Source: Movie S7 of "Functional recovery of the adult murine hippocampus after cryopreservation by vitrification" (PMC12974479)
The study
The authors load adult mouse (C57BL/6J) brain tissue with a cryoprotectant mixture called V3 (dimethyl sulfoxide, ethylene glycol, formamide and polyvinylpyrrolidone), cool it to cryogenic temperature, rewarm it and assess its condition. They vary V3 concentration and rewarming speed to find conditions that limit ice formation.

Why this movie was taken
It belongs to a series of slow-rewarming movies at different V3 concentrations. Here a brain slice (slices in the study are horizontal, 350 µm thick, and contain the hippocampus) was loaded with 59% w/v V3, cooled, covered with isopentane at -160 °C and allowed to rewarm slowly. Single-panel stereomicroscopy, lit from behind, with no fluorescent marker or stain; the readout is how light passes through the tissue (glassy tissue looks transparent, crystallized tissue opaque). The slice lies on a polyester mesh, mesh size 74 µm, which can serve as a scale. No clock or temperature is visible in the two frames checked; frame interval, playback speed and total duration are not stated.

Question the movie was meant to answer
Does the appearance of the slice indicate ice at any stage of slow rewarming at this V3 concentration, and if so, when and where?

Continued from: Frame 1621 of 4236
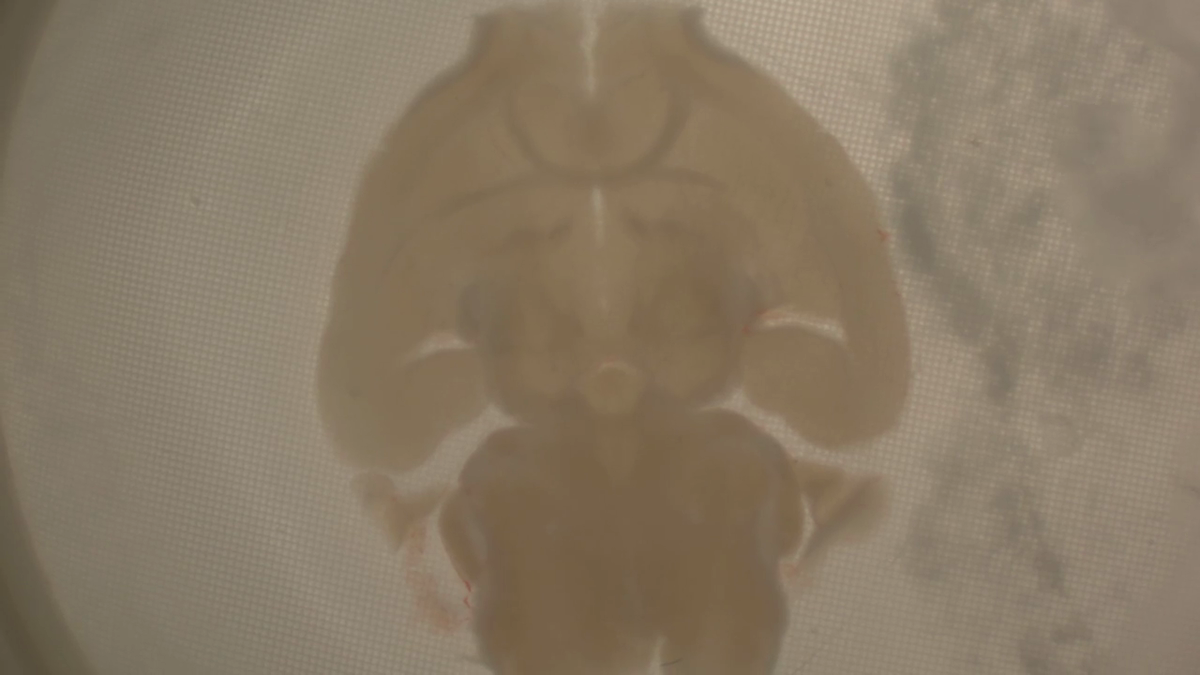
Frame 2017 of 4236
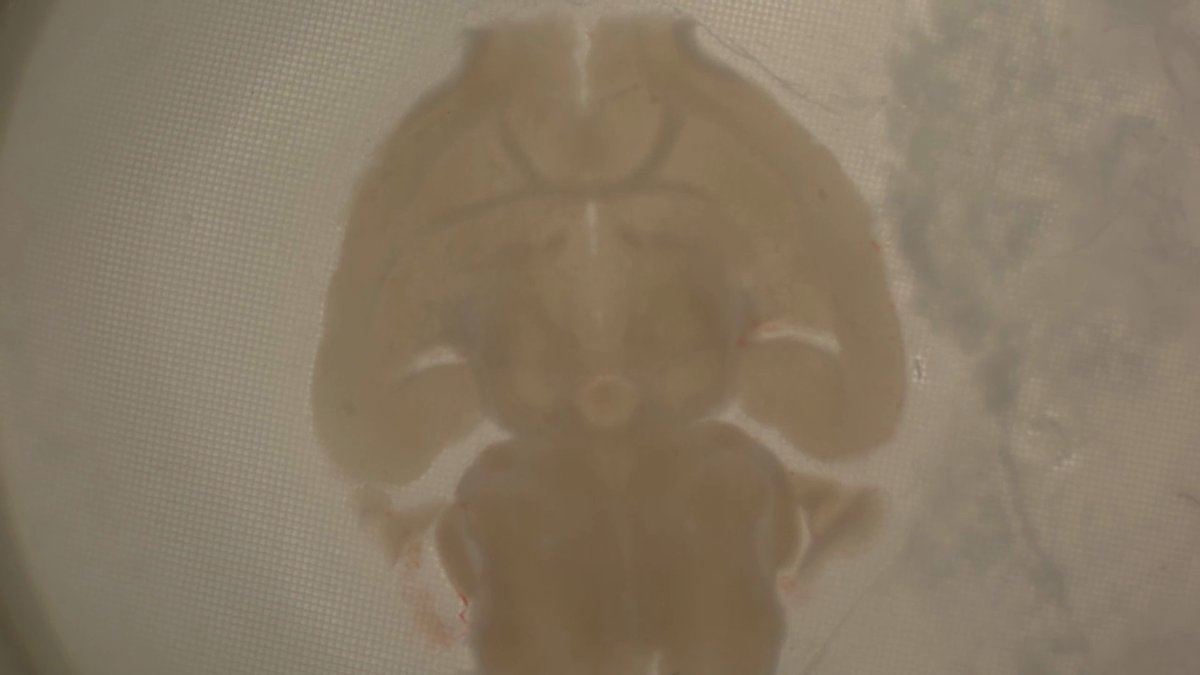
The slice still shows no ice, although the material around it is beginning to change. Cortex and both ventral hippocampi keep their light transmission, with no cloudy focus or front. The commissure gradually gains contrast and the brainstem midline becomes clearer, both within their earlier borders. Ice scattering through the tissue should blur these fibre-tract edges, so a change in focus or overlying liquid remains likelier. The striatal streaks have not returned as a dense patch, which further weakens the ice reading.

Outside the tissue, fine curved lines emerge gradually beside the rostral cortex and brainstem, and a small refractile body appears by the caudal lateral cortex and enlarges. The nearby mottling smooths and veils more mesh. Cracks in a glass usually form abruptly, so the lines are more likely edges or folds in residue or frost; the refractile body could be a bubble, droplet or crystal. Warming may be softening this residue, but none of these features enters the slice, which keeps its outline.

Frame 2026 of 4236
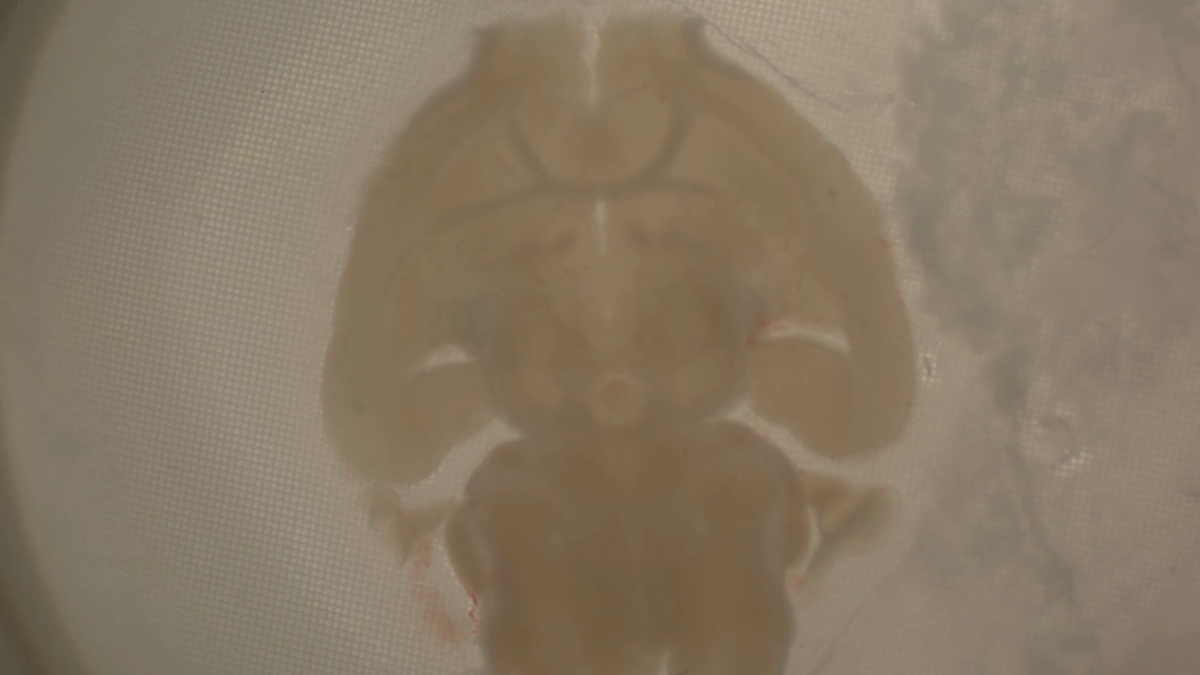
The slice is moved slightly but shows no ice forming. Cortex, both ventral hippocampi and brainstem shift together by a small amount. The blood-like threads at the brainstem edge and ventricular cleft, and the residue beside the lateral cortex, go with them, so this is a nudge of the dish or view rather than tissue swelling or contracting. Light transmission stays much the same, with no cloudy focus or front.

Fine detail sharpens a little with the move: a small dark spot in the caudal cortex and faint texture beside the third ventricle become more distinct, and the bare mesh also looks slightly crisper. This favours a change in focus or overlying liquid. Early ice should instead blur these borders and keep spreading once the tissue is still.

The water and V3 are probably still glassy or too viscous for visible crystal growth. The refractile body beside the cortex moves along with the residue, as expected if it is lodged there.

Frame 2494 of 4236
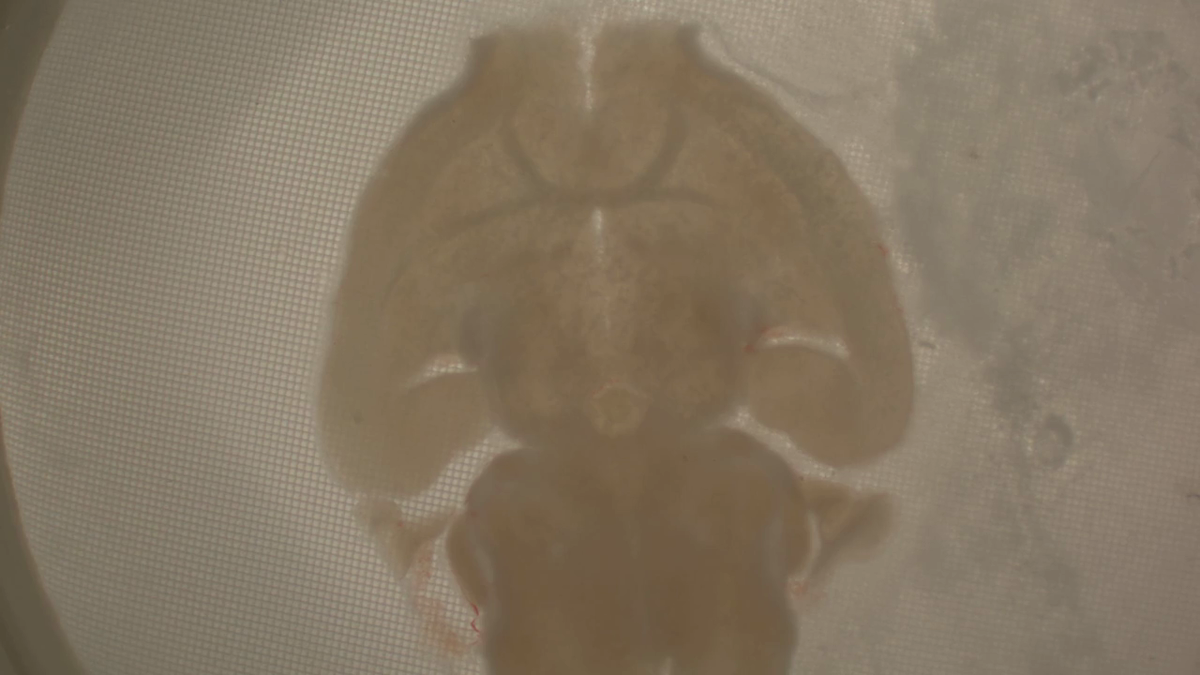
The slice develops a fine grain that sweeps across it rather than growing from fixed sites. The grain appears first in the rostral cortex and striatum of the hemisphere away from the residue, strengthens beside the third ventricle, then reaches the lateral cortex beside the residue by the end. In the deep tissue of the first hemisphere it peaks around frame 2340 and is already fading while it remains strong at the midline. Overall transmission falls only about 3%, with no sharply bounded dark or cloudy area.

A zone crossing cortex, striatum and periventricular tissue in turn fits something spreading over the surface, probably frost or a V3 film softening as warming advances across the dish. The bare mesh beside the first hemisphere sharpens over the same period, which supports this. Tiny crystals forming and melting inside the tissue remain possible, but ice in the study's 56% slow-rewarming movie looks different: a front spreads from one lateral cortex and the tissue darkens by roughly 25 to 35% relative to the mesh. A similar grain precedes that front, and lies over the tissue-free ventricle too.

The paired dark spots lose definition beneath the grain. Outside the slice, the refractile body becomes more compact and ring-like, and new clumps appear in the distant residue, possibly as it warms.

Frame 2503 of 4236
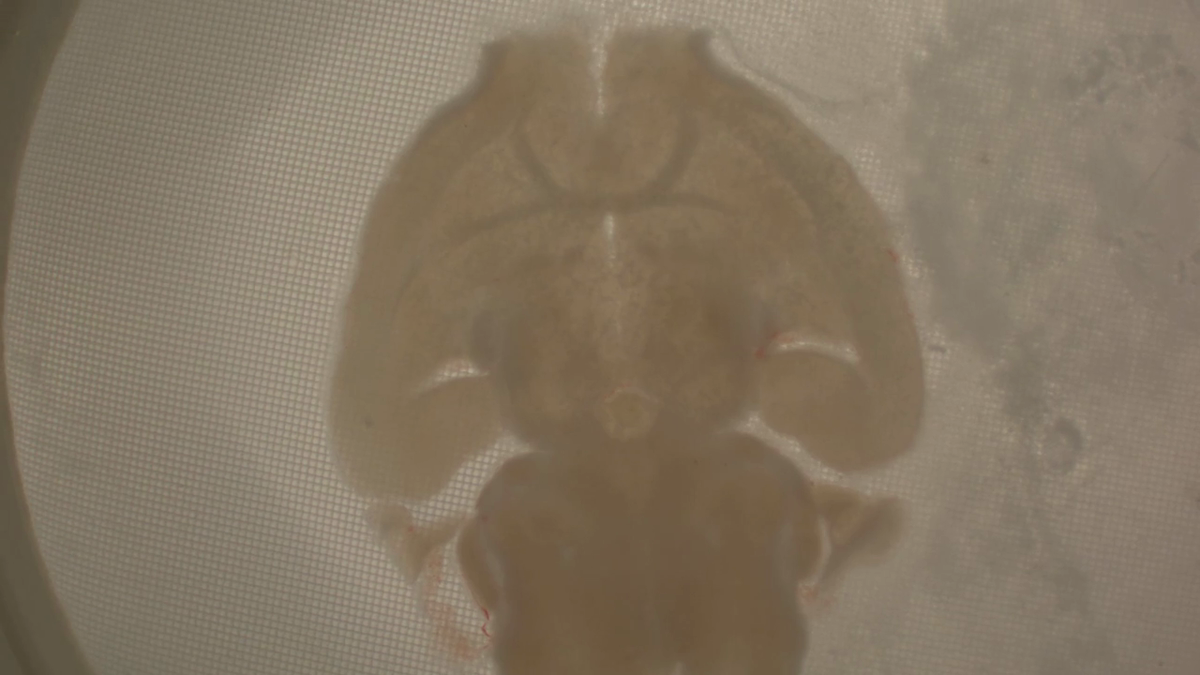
The slice shows no sign of crystallizing over these few frames; it is moved slightly together with the mesh, dish rim and residue. The blood-like threads and the small spot in the caudal cortex keep their places on the tissue, so this is displacement rather than swelling or shrinkage.

The grain beside the third ventricle stays much the same, while that in the lateral cortex beside the residue looks somewhat more distinct as the view shifts. Light transmission changes by less than about 2%. A small refocus or the continuing sweep of the grain explains this better than ice, which should darken the tissue as it grows.

Mesh shows faintly through the caudal lateral cortex on the side away from the residue, so the tissue there still passes light with little scattering. That argues against dense ice at that site, but says nothing firm about the thicker-looking, fibre-rich core.

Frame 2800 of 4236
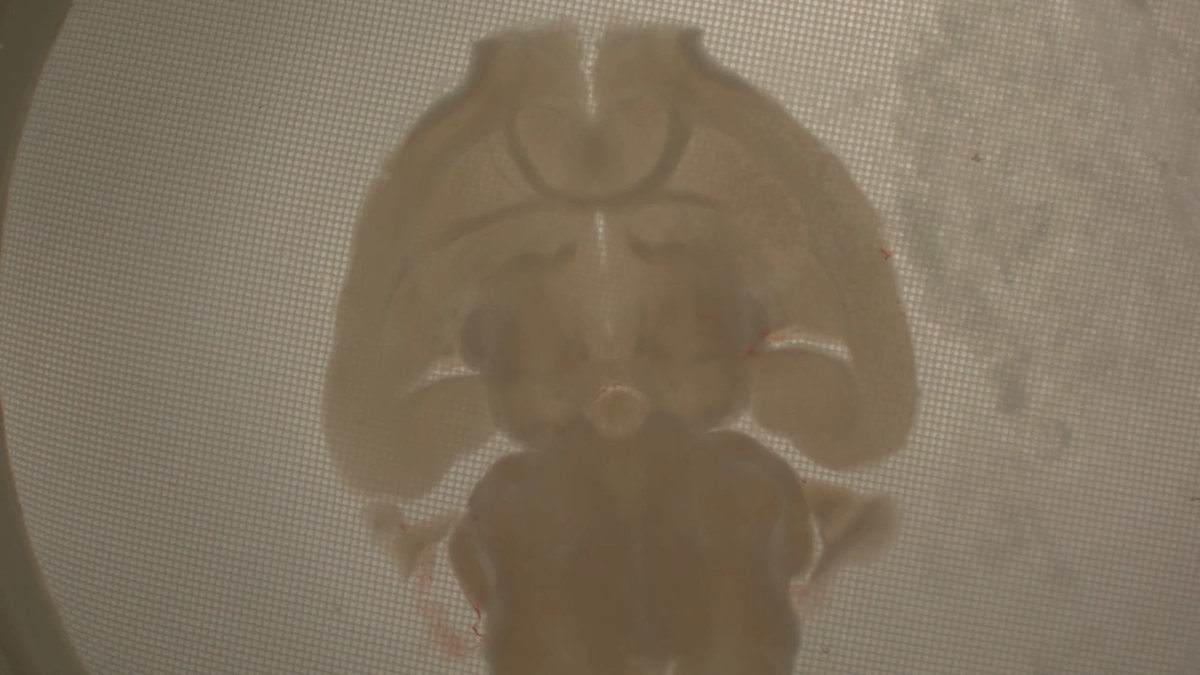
The slice clears in the same order in which its grain spread. Deep tissue of the hemisphere away from the residue is already nearly smooth, the grain then fades around the third ventricle, and it meanwhile strengthens in the lateral cortex and striatum beside the residue, greatest there around frame 2660, before beginning to fade there too. No area turns strongly dark as it passes. The paired dark spots re-emerge, the whole U of the anterior commissure becomes crisp, and fine striations, possibly striatal fibre bundles, appear on both sides.

Bare mesh on the residue side sharpens roughly 400 frames after mesh beside the other hemisphere, with an extra gain at a small late shift of the view. Because tissue and tissue-free mesh clear in the same direction, the grain was probably a frost or V3 film softening or melting as warming crossed the dish. Tiny crystals melting inside the slice could also explain it, but ice dense enough to darken the tissue never appeared.

The residue outside thins and its ring-like body fades. Some speckle remains in the striatum and lateral cortex nearest the residue. The brainstem darkens by about 6% while the rest of the tissue darkens by about 4%. It also gains internal detail, so myelin and clearer liquid are likelier than dense ice.

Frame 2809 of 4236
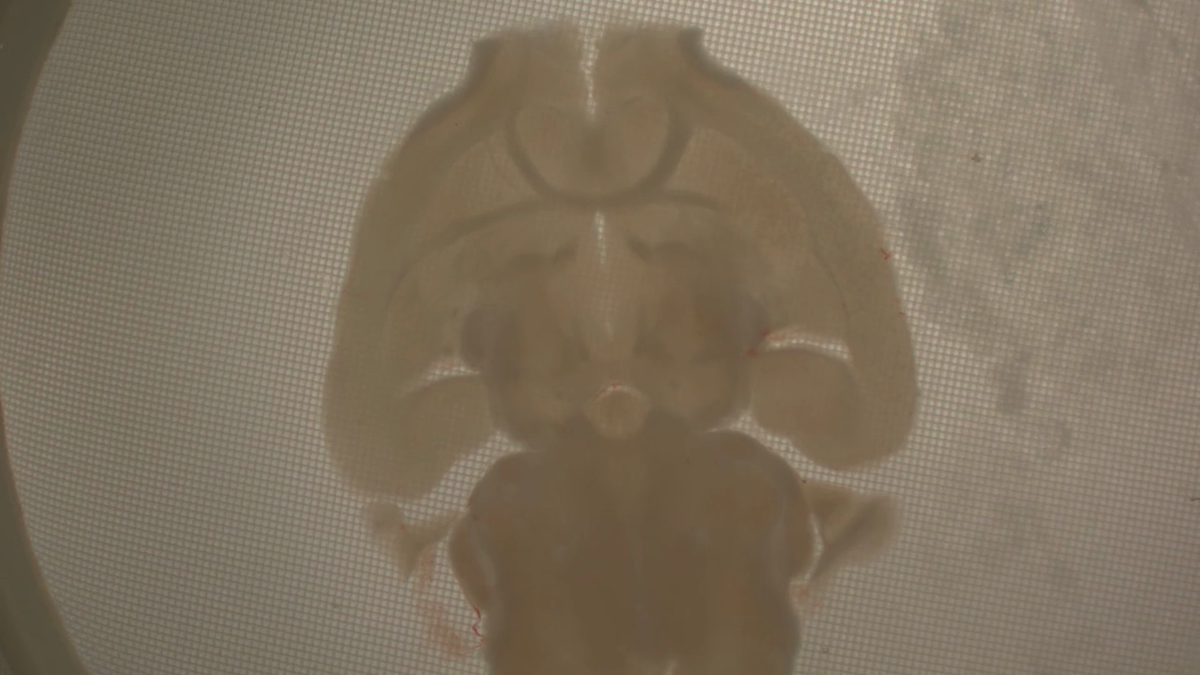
The slice does not visibly change over these few frames, so the clearing of the deep grain holds, at least briefly. The commissure, the paired dark spots and the striatal striations stay distinct within the same borders, and no cloudy focus appears in cortex, ventral hippocampus or brainstem. A slight dimming is shared by tissue and bare mesh, so lighting or exposure explains it better than scattering by new crystals.

Mesh remains faintly visible through the caudal lateral cortex away from the residue, so light still crosses that tissue with little scattering. The water and V3 there are either still glassy or already a viscous liquid without dense ice; without a temperature readout, transparency cannot tell these apart. The darker brainstem is harder to judge, because its myelin could mask sparse, fine crystals.

The speckle in the striatum and lateral cortex nearest the residue neither spreads nor clears, so its origin stays open.

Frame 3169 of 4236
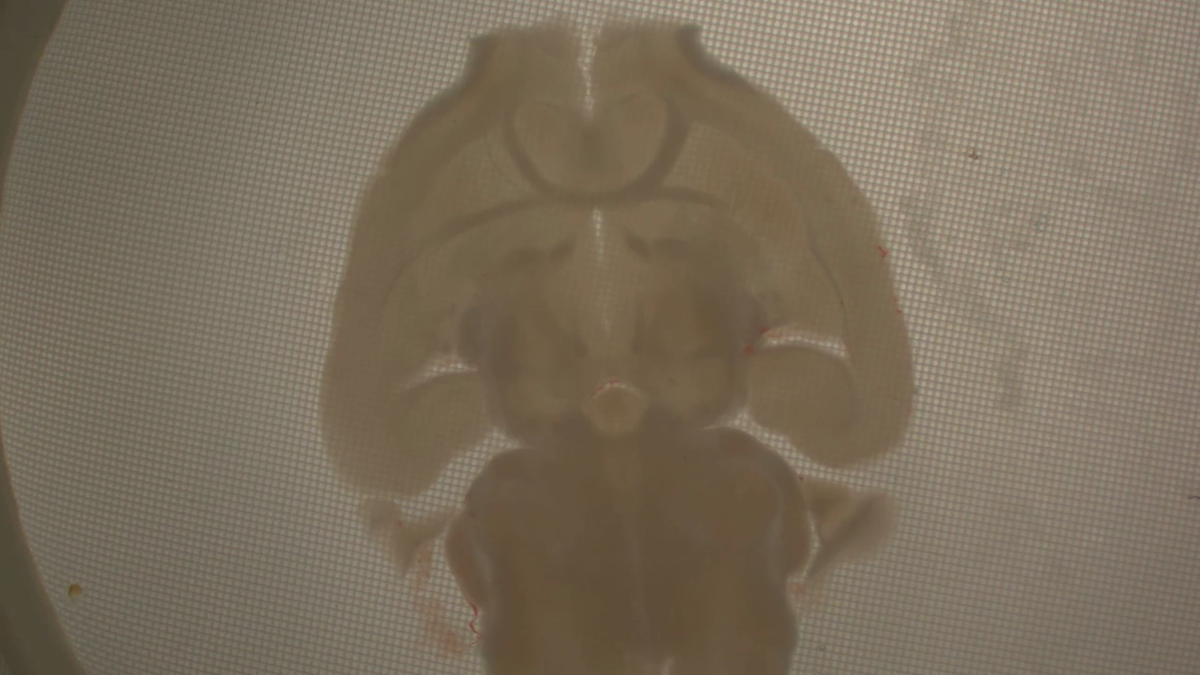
The slice continues to clear without first turning cloudy. The speckle left open in the striatum and lateral cortex nearest the residue has largely smoothed away. Mesh now shows faintly through that striatum and cortex, as it did in the opposite caudal cortex, so light crosses both hemispheres with little scattering, which argues against dense ice there.

Outside the tissue, the residue thins gradually and the mesh beneath it reappears, without the view shifting much. This favours real melting or dissolving over refocusing, and the speckle beside it was probably a related surface film. Tiny crystals melting inside the tissue remain possible, but no opaque stage preceded the clearing. If the surroundings are melting, the V3 in the slice is probably now a viscous liquid rather than a glass.

The curved line in the lateral cortex is sharper, with a blood-like thread beside it and no spread, which fits the external capsule better than a crack. The brainstem stays dark from probable myelin, so sparse ice there cannot be excluded.

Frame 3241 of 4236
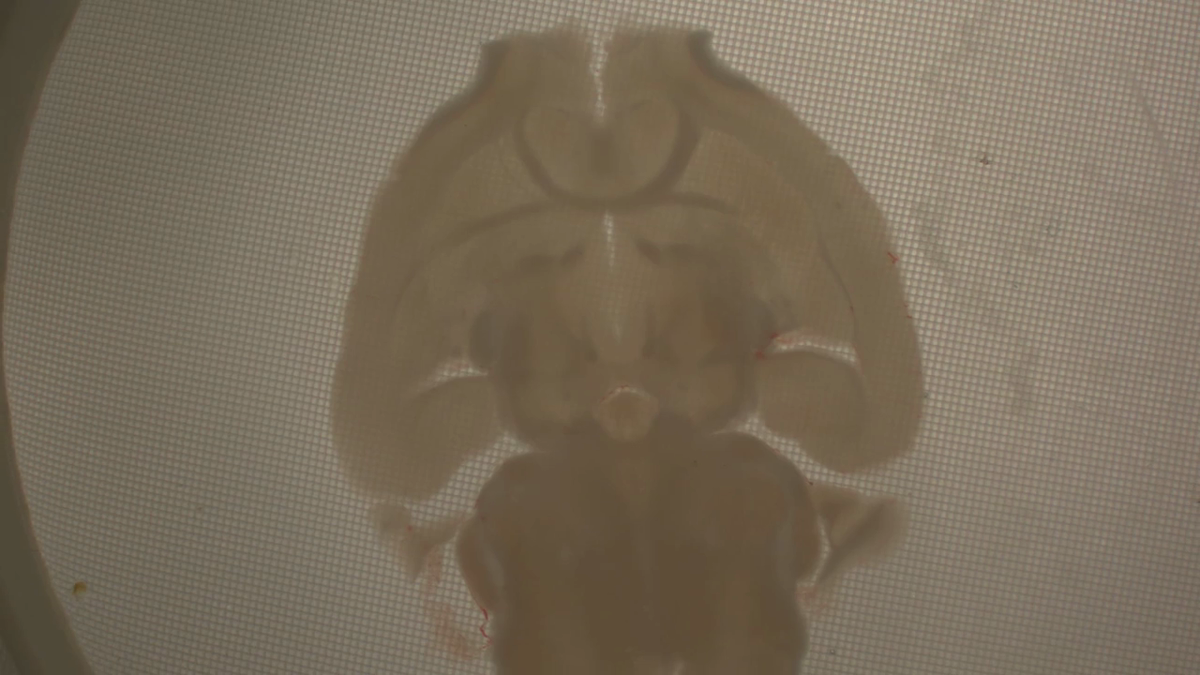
The slice holds its transparency, with no cloudy focus or front in cortex, striatum or ventral hippocampus. Mesh remains faintly visible through the lateral cortex and striatum, so little light is being scattered there. If the V3 is now a viscous liquid, as I guessed, any crystals in these regions must be sparse or too small to scatter visibly.

The slice briefly looks about 2% wider and then returns, but both changes are abrupt and the mesh and the debris near the dish rim spread apart with it. This is a change of height or magnification, not osmotic swelling. The external capsule and paired dark spots sharpen without extending their borders.

The fine striatal lines and their warm tint vary with these shifts, so some of what I called striatal fibre bundles is probably mesh seen through clear tissue. Some thin residue still lies beside the lateral cortex, so melting outside the tissue may not be complete. The brainstem is still too dark to exclude sparse ice.

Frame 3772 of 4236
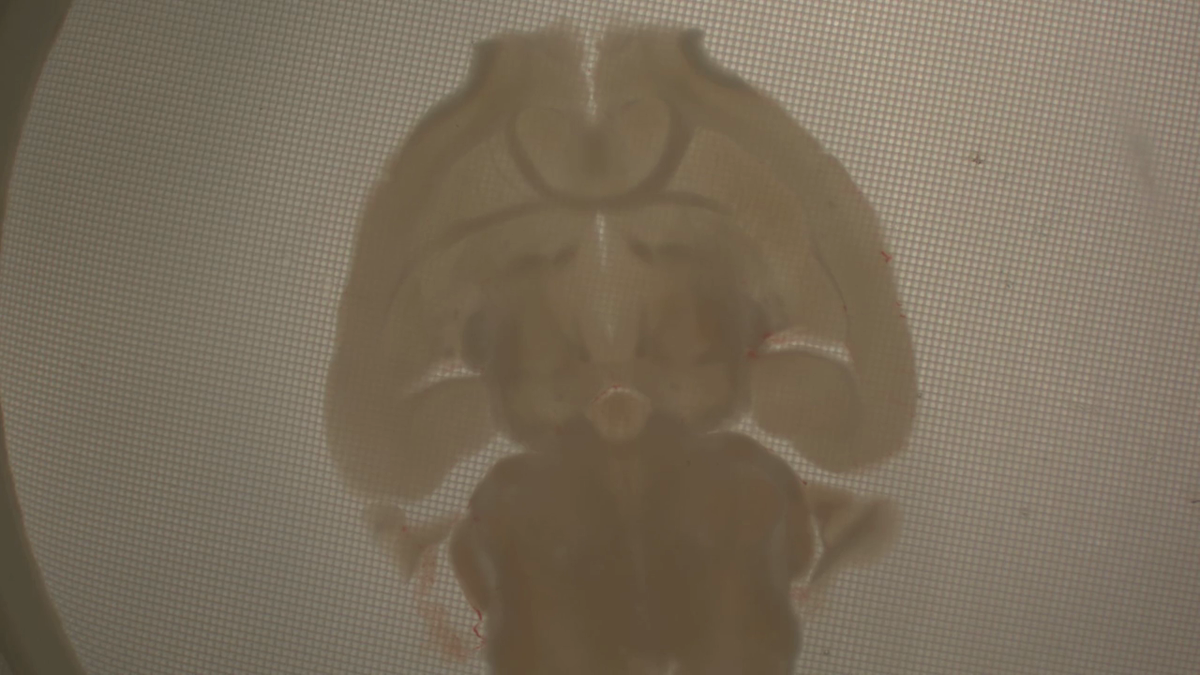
The slice stays clear while the last frozen-looking material beside it disappears. Mesh still shows faintly through striatum, lateral cortex and ventral hippocampus, and no opacity forms and then clears, so these regions probably hold V3 as a viscous liquid with little or no light-scattering ice.

The residue beside the lateral cortex fades steadily in place, mostly over the first half of the interval, leaving sharp mesh. If it was frost or frozen V3 solution, the slice has probably warmed through much of the range where ice grows, so its clarity now says more about 59% V3 than it did early on. Without a temperature readout, this remains a guess.

The slice keeps its width and outline, and the blood-like threads hold their places on it, so there is no visible swelling or shrinkage. The myelin-rich brainstem remains dark and unchanged, and sparse ice there still cannot be excluded.

